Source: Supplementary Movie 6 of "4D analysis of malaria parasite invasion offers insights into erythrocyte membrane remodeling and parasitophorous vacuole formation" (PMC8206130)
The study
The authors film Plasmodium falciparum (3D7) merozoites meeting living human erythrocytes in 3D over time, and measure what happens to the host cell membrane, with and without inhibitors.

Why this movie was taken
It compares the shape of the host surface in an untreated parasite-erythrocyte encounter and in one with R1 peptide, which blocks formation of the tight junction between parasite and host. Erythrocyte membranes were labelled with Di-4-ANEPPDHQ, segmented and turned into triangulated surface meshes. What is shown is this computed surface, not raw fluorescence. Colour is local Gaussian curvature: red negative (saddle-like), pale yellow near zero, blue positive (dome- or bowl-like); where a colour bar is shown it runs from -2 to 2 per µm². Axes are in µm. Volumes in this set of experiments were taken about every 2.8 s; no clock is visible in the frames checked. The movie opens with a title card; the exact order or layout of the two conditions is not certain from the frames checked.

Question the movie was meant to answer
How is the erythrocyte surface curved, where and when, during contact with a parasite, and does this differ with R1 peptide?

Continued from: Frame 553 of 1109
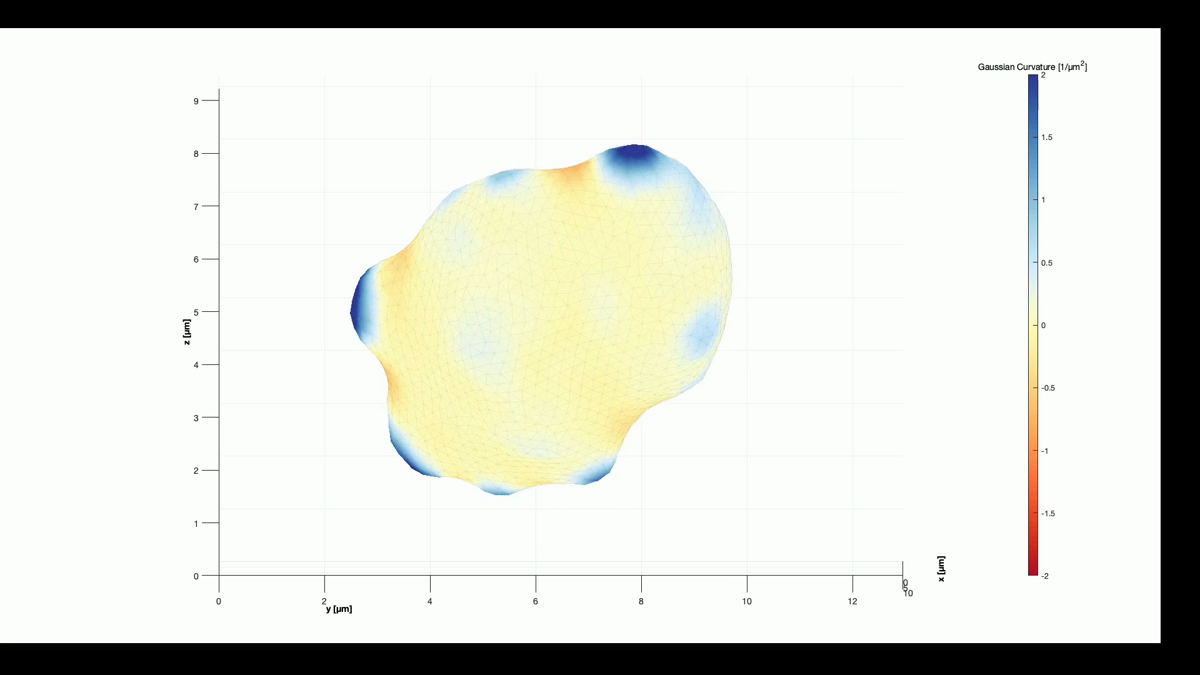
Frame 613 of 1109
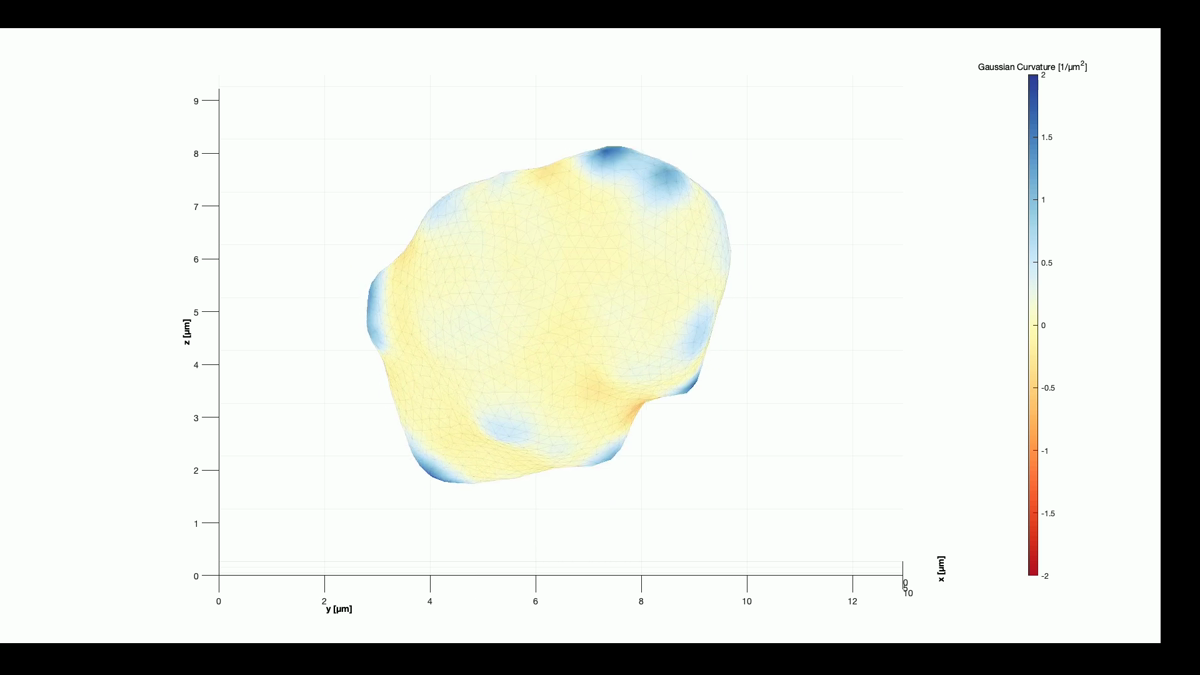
The erythrocyte's crenation is partly relaxing on one side rather than maturing into spicules. The side shoulder softens unevenly from beyond 2 to about 1 per µm², recovering briefly more than once, and retracts roughly 0.3 µm, while the groove below it flattens into a nearly straight edge. My view of this shoulder as the best candidate for a stabilised projection was therefore too strong.

The bottom lobe flicks out and back every few volumes, once reaching about z = 1 µm, and ends retracted by about 0.8 µm from there. It keeps to much the same place near the opposite groove. Recurrence there suggests a locally compliant membrane, although mesh error at this z extreme remains possible. The groove stays between about -0.3 and -0.8 whether the lobe is out or in, so, contrary to my last note, it does not simply depend on the lobe's projection. A sharper corner now borders its other side.

The far upper dome alternately tightens and spreads, ending as two weaker domes. A faint positive patch low on the face lacks a saddle neck, so nothing indicates another entry. The face-on outline is also still shrinking, which fits a cell rounding up as it crenates, though tilt could contribute.

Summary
A merozoite enters an erythrocyte, which has no endocytosis of its own, by joining AMA1 to inserted RON2 and driving through that tight junction, while the host bilayer and spectrin skeleton bend around it. That mechanism comes from other work; this movie shows only the host surface, first in an untreated encounter labelled as having two parasites, then (frames 677–1017) in one treated with R1.

The untreated cell began as a nearly flat-faced disc with an uneven rim (frame 124). A pit about 1 µm wide with a saddle neck formed from frame 187 and was gone by 213. A second, 3 µm away, began at 211 while the first was still open and was gone by 247. The face then stayed nearly flat. By about frames 420–470 the rim was lobed, probably early echinocytosis; its lobes fluctuated and partly relaxed by 613, without clear spicules.

The R1 cell was already folded when first shown. Around frames 793–823, under the caption "Attempted internalization", its fold deepened; it then became a broad trough, and the cell finally bore rounded knobs all over.

No clock is visible. Frames 123–613 hold 131 volumes, about six minutes at 2.8 s each.

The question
Largely answered, for one cell per condition. In the untreated encounter the strongest bending was local and brief: two compact pits, above 2 per µm² with necks beyond -2, lasting about 7 and 10 volumes (some 20 and 28 s), while the rest of the face stayed near zero. The first pit could be seen through, so it pointed inward. Each vanished within one volume, which fits neck sealing, although recoil after a parasite left is not excluded by the mesh.

With R1, the host still bent strongly, reaching -2 per µm² in the fold. But no isolated, ring-necked, 1 µm pit formed and closed. The deformation opened into a curved trough about 3 µm long that changed shape over many volumes, and from about frame 979 domes above 2 per µm² covered face and rim. So deep bending does not need the AMA1–RON2 junction, whereas a compact pit that closes cleanly was seen only without R1. The R1 cell is viewed obliquely and was folded from the start, so the comparison is qualitative.

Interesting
First, the two untreated pits overlapped by only about one volume. The parasites may have arrived at different times, or one entry may alter the host for the next. I am confident of the overlap, not the cause. Labelled parasites and a junction marker, compared across single and double invasions, would test this.

Second, crenation was stronger with R1: knobs all over the visible surface, against wandering lobes mainly at the untreated rim. In other work R1 left echinocytosis intact and often prolonged, calcium chelation did not stop it, and rhoptry lipids left in the outer leaflet were proposed as the cause (PMC4344246). In the R1 example of Supplementary Movie 5 a merozoite lies in a host fold and the cell later turns spiky. Confidence is high for the difference between these two cells, low for its cause; labelled rhoptry lipid and more cells would help.

Third, the untreated cell's face-on outline fell about 8% across the two pits, then about 18% more by frame 613. In Supplementary Movie 3, a cell invaded by two merozoites loses surface area as each vacuole seals, and its reduced volume goes on rising during echinocytosis. The same membrane loss, then rounding, would explain this outline, but it is a projection and tilt could contribute; whole-mesh area and volume would decide.

